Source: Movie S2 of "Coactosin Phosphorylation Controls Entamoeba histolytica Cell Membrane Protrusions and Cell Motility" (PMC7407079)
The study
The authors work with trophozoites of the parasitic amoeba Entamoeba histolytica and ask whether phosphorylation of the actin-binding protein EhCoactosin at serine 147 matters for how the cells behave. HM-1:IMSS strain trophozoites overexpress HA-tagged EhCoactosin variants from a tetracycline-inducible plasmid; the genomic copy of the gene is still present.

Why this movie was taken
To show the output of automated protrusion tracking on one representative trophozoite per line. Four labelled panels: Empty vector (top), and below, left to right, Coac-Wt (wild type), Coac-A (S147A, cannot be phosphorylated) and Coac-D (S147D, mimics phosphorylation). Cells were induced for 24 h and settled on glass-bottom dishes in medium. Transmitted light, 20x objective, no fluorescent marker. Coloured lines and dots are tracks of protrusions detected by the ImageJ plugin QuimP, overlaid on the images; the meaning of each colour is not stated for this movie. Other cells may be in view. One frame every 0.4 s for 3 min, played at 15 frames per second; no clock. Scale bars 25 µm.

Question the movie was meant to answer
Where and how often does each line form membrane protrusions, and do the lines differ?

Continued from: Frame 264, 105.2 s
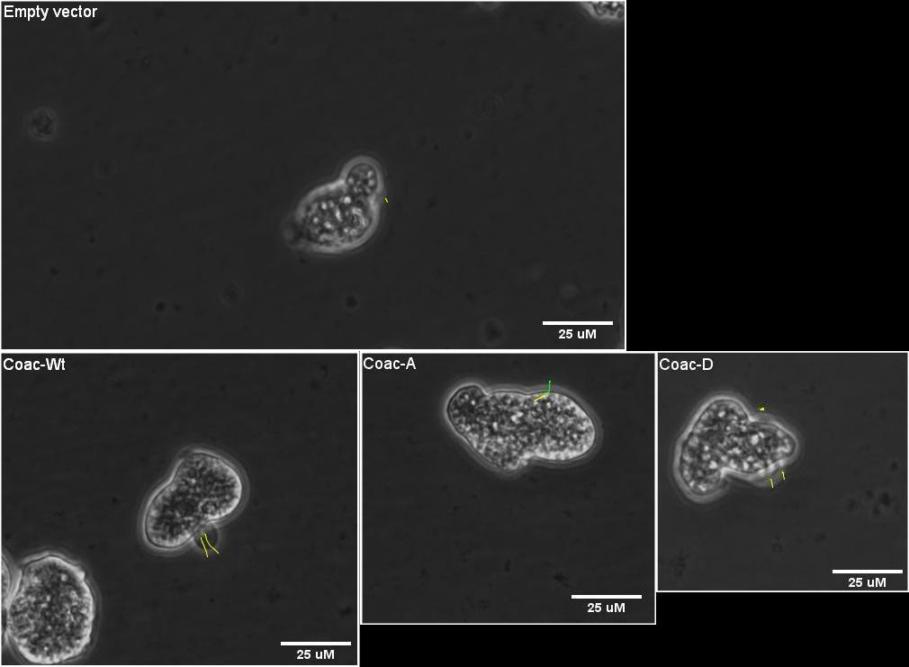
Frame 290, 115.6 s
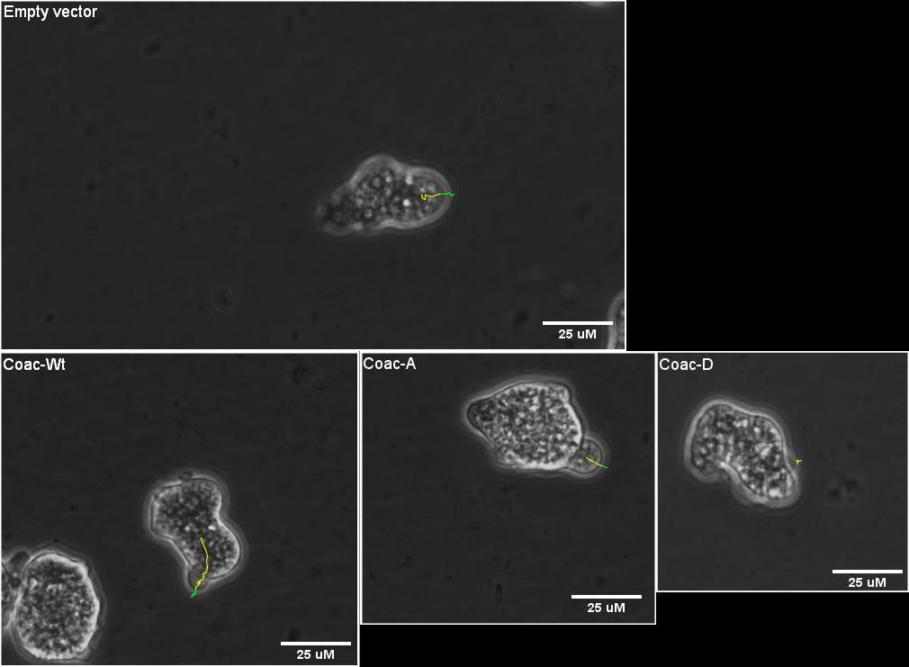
All four cells now reopen at or beside an existing front, so even the ones that kept turning hold a heading for a while. The Coac-A cell shows how one site is chosen. It smooths out by 112 s, absorbing its crumpled stub while its previous lobe narrows into a dark rear. Tiny blebs then lift from opposite corners of its broad front, the upper from about 112.4 s and the lower at 114.0 s. Within 2 s the later one balloons, with few granules inside yet, while the earlier stalls and fills in to a blunt corner. Opening first therefore does not decide the winner; the gap that widens most probably drains the shared pressure, leaving the other to reseal.

The empty-vector cell lifts a clear bleb beside its knob at 106.8 s, which fills and merges with it, then extends again from 114 s with its dark tail still behind.

The Coac-Wt hollow bleb fills by 108.8 s while one old lobe empties; a bulge then advances from the new lobe's tip. Coac-D bends its lobe downward by 110.4 s, then mostly pauses, so its single front lasts longer than the "briefly" I expected.

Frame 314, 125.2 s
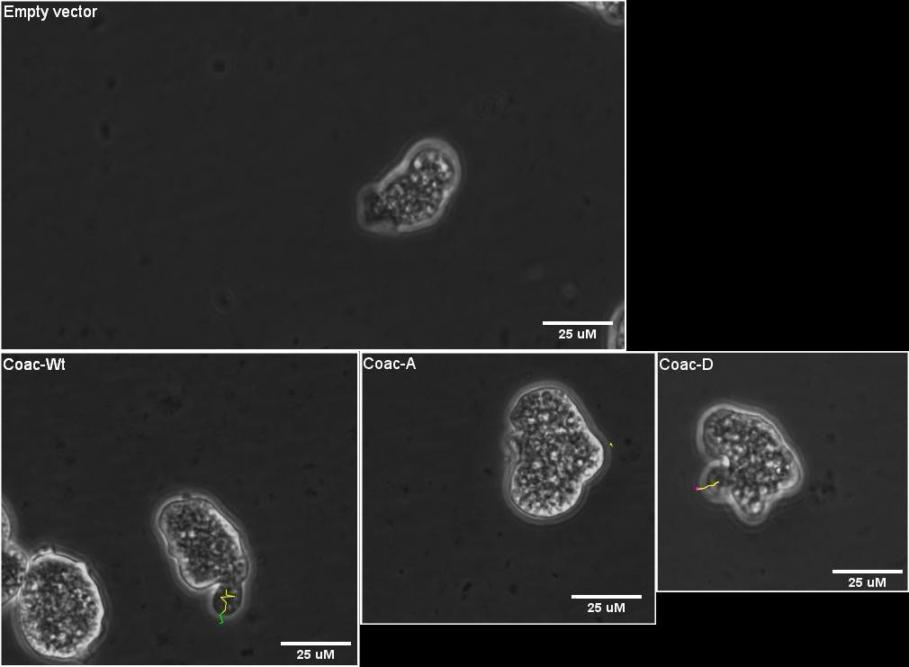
Blebs now seed further blebs, so a cell can turn sharply while each opening stays close to the last. The Coac-A cell shows this best: granules fill its balloon by 117-119 s, then a clear bleb opens from the underside of that lobe at 120.4 s, fills by about 122 s and broadens until the cell is bean-shaped. Its dark rear is absorbed, so the axis swings roughly a quarter turn and the heading I described lasts only seconds. The young lobe's cortex was probably still weak.

The empty-vector cell also turns, lifting a clear cap from the side of its front by 118.8 s and filling it by 122 s, but its dark tail persists.

Coac-D's pause ends with a lobe that lengthens and fills from 117.2 to 120.4 s with no visible track, another likely undercount. A clear bleb then opens in the hollow beside it by 125.2 s, making the cell multipolar again. Coac-Wt rounds off its tip, then raises a small bleb at that end's corner at about 119 s. Granules trickle in, and a second bleb opens from its base by 123 s, remaining granule-poor behind a narrow neck.

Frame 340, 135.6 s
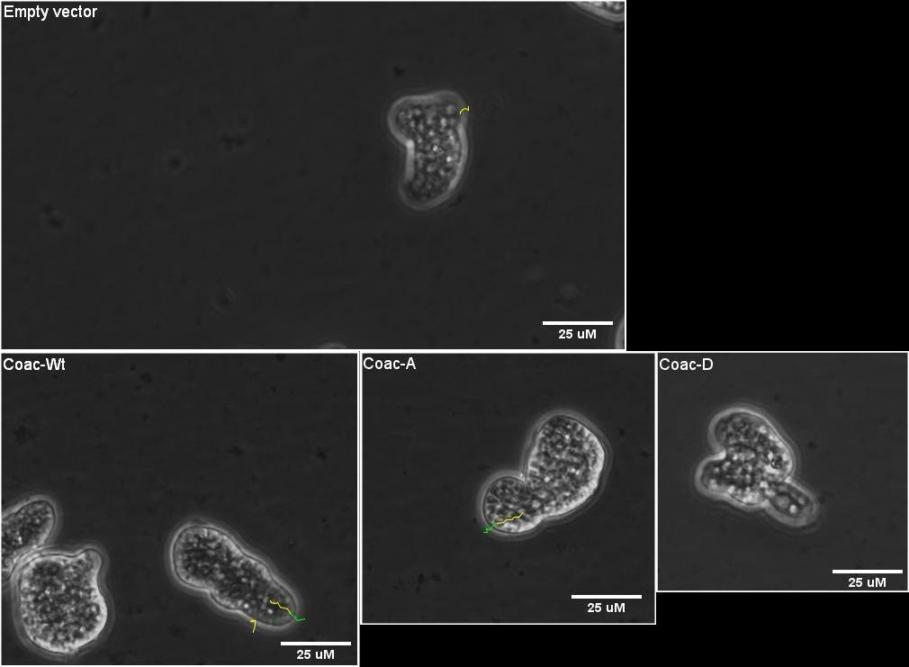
Contraction gathers the Coac-A cell into a smooth oval by about 130 s, then pressure escapes through one small gap. A clear bleb opens at its lower, convex corner by 132.0 s, is a granule-filled sphere behind a narrow neck by 134.0 s, and broadens with its neck by 135.6 s. Cytoplasm thus follows the membrane within about 2 s, and the neck's widening suggests the surrounding cortex gives way rather than resealing.

The Coac-D cell fills its hollow bleb by 128.8 s while the lower lobe shrinks. It then opens a bleb on the far side at 130-132 s, which lengthens into a finger holding only a few granules, perhaps because its neck restricts flow. Two opposed lobes persist, so it remains multipolar.

The Coac-Wt cell instead blebs beside its newly filled lobe at 130.4 s and stretches into one tapered front. The empty-vector cell extends its front, then bends sideways by 134 s; its dark tail, which I described as persistent, has been absorbed into a rounded rear.

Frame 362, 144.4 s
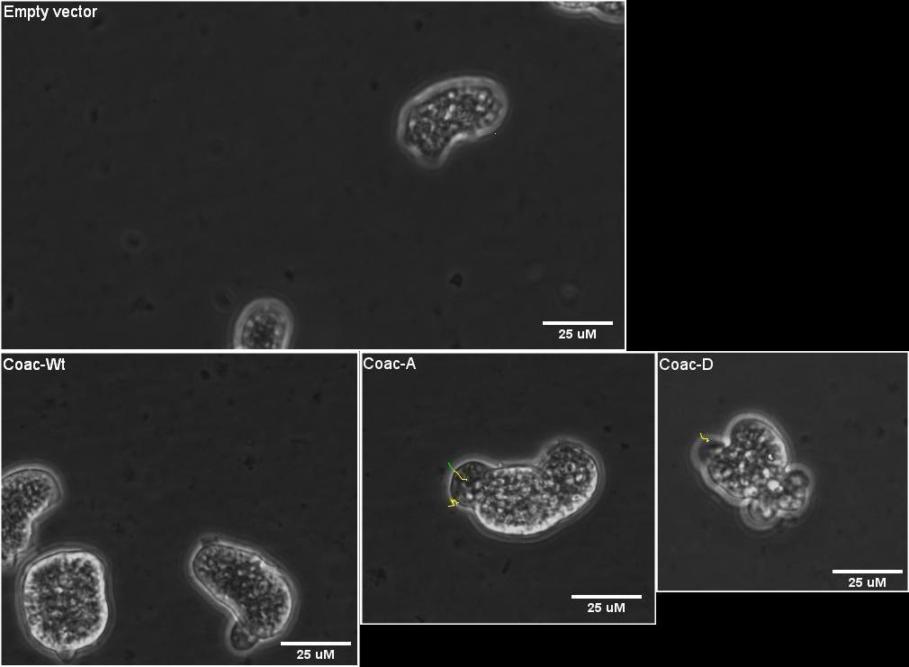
Cytoplasm commits to one opening in three cells, while the Coac-D cell splits its pressure among several. Its sparse finger shortens from about 138 s, and by 141.6 s a cluster of small knobs crowds its base. Retraction probably raised local pressure against a cortex weak at several points, with no gap wide enough to drain the rest. A granule-poor bleb then lifts from the opposite flank, near the old cleft, by 144.4 s, so the cell remains multipolar.

The Coac-A cell widens its neck into a bean shape by 140 s, as its earlier necks did. A clear bleb then opens at a corner of that newest lobe at 142-144 s, most granules still behind it, so it holds its heading this time.

The empty-vector cell abandons its sideways bend: a clear cap opens at the opposite corner of its front by 136.4 s, granules fill it into a lobe by 140 s, and the heading swings back while the former rear shrinks to a stub. The Coac-Wt cell's tapered front blunts, and a small, narrow-necked bleb emerges from its underside by 142.8 s, so its single front lasted only seconds.

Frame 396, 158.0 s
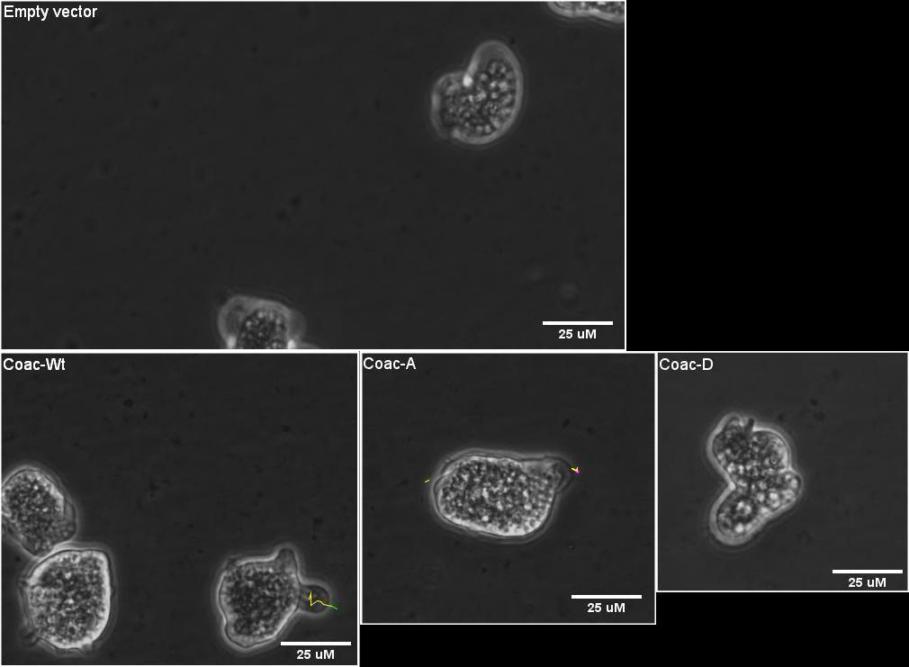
Pressure now vents through single gaps while older lobes drain, and in the Coac-A cell this keeps the heading. Its corner bleb fills by 146.8-148.8 s, and the neck widens until the lobe merges into a blunt front by 158 s. Its old lobe meanwhile shrinks, and a clear bleb on that retreating end from about 151 s shrinks to a crumpled tip instead of filling. Membrane detachment there was not enough to redirect the cell, probably because cytoplasm was already flowing away.

The Coac-D cell fills its upper-left bleb by about 151 s, then opens a lower lobe that fills by 153.6 s behind a deep cleft. The crowded knobs are absorbed on that side, and the cell remains two-fronted.

The Coac-Wt cell absorbs its underside bleb and compacts, lifts a narrow knob at its upper corner by 153.6 s, then balloons beside it by 158 s, with few granules inside. The empty-vector cell blebs from its front corner and bends upward around a sharp cleft, with granules filling the new lobe.

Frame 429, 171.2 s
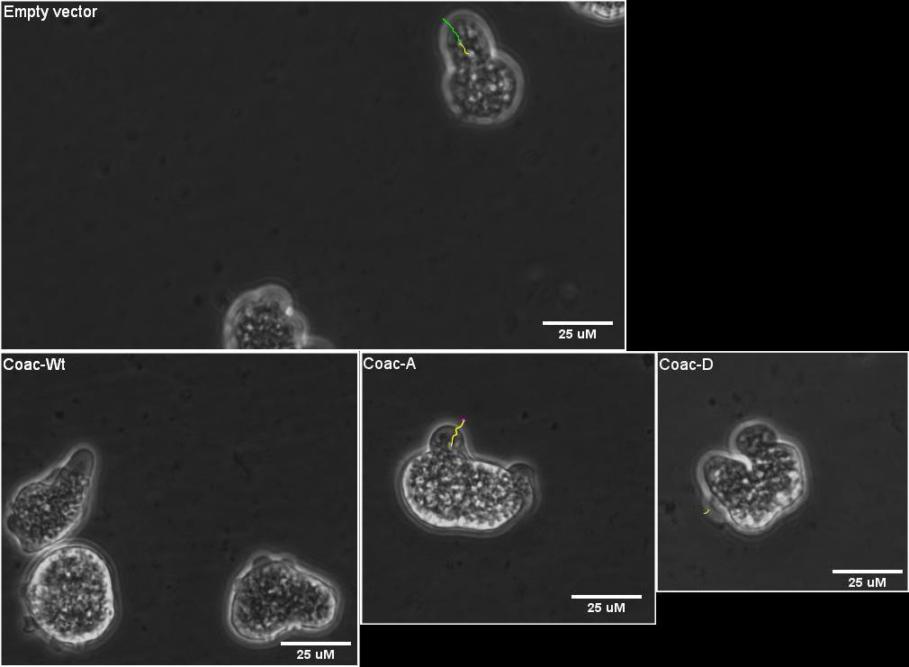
The Coac-A cell now holds its heading for one round of blebbing, then breaks from it. A clear bleb opens at its front by 160.0 s, opposite the crumpled tip, and granules fill it by 162.4 s. The neck becomes a shallow waist and the cell pauses, until a low bulge near that waist at 168.8 s becomes a narrow-necked side lobe by 171.2 s, already holding granules. Recently remodelled cortex there was probably still weak, as at earlier junctions, though the persistent crumpled tip suggests the rear outlasts this turn.

The empty-vector cell closes its cleft and rounds up by 164.8 s, lifts a clear cap close to the former cleft, and fills it into a lobe by 171.2 s. The Coac-D cell blebs within its own cleft by 162.4 s, and its lower lobe merges into a compact body, though an upper knob and a left lobe remain. The Coac-Wt balloon fills and widens into a blunt taper, leaving only small bumps opening on its upper flank. Its untracked neighbour lengthens a narrow front, so sustained extension is possible in that line too.

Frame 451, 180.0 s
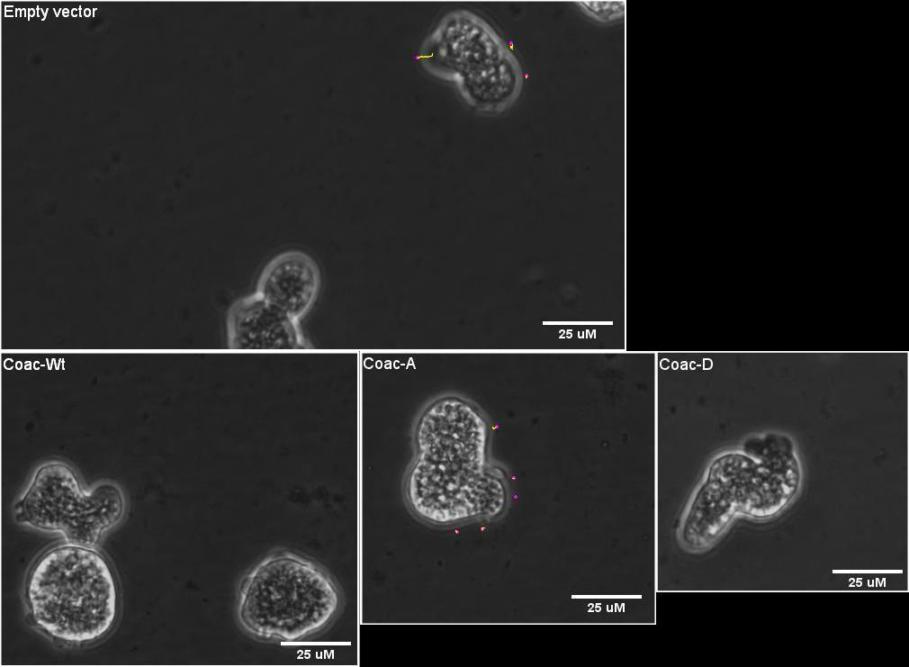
Each new opening again captures the cytoplasm, and in the Coac-D cell it gives a single dominant front as the movie ends. A small bleb beside its left lobe takes in granules by 172.8 s and becomes a roughly 20 µm arm by 177 s, while its upper knob darkens and crumples. That knob now resembles a uroid, so this cell's multipolarity is not fixed.

The Coac-A side lobe fills by 172.8 s, and its neck widens to a shallow waist as the body turns. The crumpled tip survives as a sideways stub, a remnant of the old rear rather than the pole opposite the new front.

The empty-vector cell lifts a clear bleb from its flank near the cleft by 178-180 s, still granule-poor. The Coac-Wt cell withdraws its taper and rounds up; its neighbour's narrow front also shortens as a side lobe fills, so that extension was not sustained.

All four lines make blebs that look pressure-driven. One tracked cell each, with imperfect tracks, cannot establish differences in rate between the lines.

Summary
*Entamoeba* trophozoites in all four lines move by repeated blebbing that looks pressure-driven. Clear membrane lifts at one site, granules follow within about 2-4 s, and older lobes drain as the new one fills. In the Coac-Wt cell, granules wait behind a sharp line at 33.2 s, spill in at one end of it from about 35 s, and the line fades by 37 s, probably as old cortex is dismantled. Myosin and actin are not visible, so contraction and cortical breach remain inferences.

The position of each bleb sets the heading. The empty-vector cell keeps a dark tail from about 88 to 125 s while its front veers, loses it by 134 s, bends one way and then swings back. The Coac-Wt cell alternates between rounding up and single tapered fronts. The Coac-A cell twice gathers into a compact body and then blebs at a new site (78.4 and 132.0 s), and at other times blebs from the side of its newest lobe (52.4, 120.4 s), so its tails and axis change repeatedly. The Coac-D cell often carries competing lobes, but ends with one dominant arm at 177 s.

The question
Where: all lines bleb at fronts, flanks and the junctions of old lobes. The empty-vector cell more often reuses its front (84.8-105.2 s), whereas the Coac-D cell often holds several lobes (0, 48.4, 135.6 s). The Coac-A cell usually has one or two lobes, at shifting sites.

How often: in 180 s, distinct outward advances of more than 2.5 µm within 2 s number about 21 (empty vector), 23 (Coac-Wt), 16 (Coac-A) and 26 (Coac-D). Coac-A stays lowest and Coac-D highest when the criterion is varied. The drawn tracks are less reliable, since they miss blebs (117.2-120.4 s) and split others (46.8 s).

Do they differ: these four cells do. Net shifts are about 150, 100, 27 and 18 µm, along paths of about 190, 130, 150 and 90 µm. The Coac-A cell thus travels as far as Coac-Wt but turns back on itself, while the Coac-D cell both moves less and turns. One cell per line cannot separate line effects from cell-to-cell variation. In the paper's companion field movie, cells of all four lines overlap in distance covered over 40 s, roughly 5-55 µm.

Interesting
1. New blebs often open at the necks of recent ones (Coac-Wt 95.6 and 105.2 s; Coac-A 168.8 s). Freshly remodelled cortex may be weak, or concave membrane may favour detachment, as in *Dictyostelium* (PMC5532237). I am moderately sure of the pattern, but convex sites also bleb (52.0, 132.0 s). Imaging a live actin marker and measuring curvature before each bleb would separate these.

2. One opening often seems to silence others: of two Coac-A blebs at 114.0 s, the later balloons while the earlier stalls, and the rear bleb near 151 s collapses unfilled. Shared pressure may select the front. I am moderately sure, although Coac-D knobs coexist at 141.6 s; local cortical ablation during bleb growth should stop or shrink competing blebs.

3. Crumpled, uroid-like ends form, vanish and reappear (Coac-A 55.6-78 s; Coac-D 177 s). They may store slack membrane rather than fix polarity. I am unsure, because no uroid marker is present; a membrane dye with labelled surface lectin could test it.

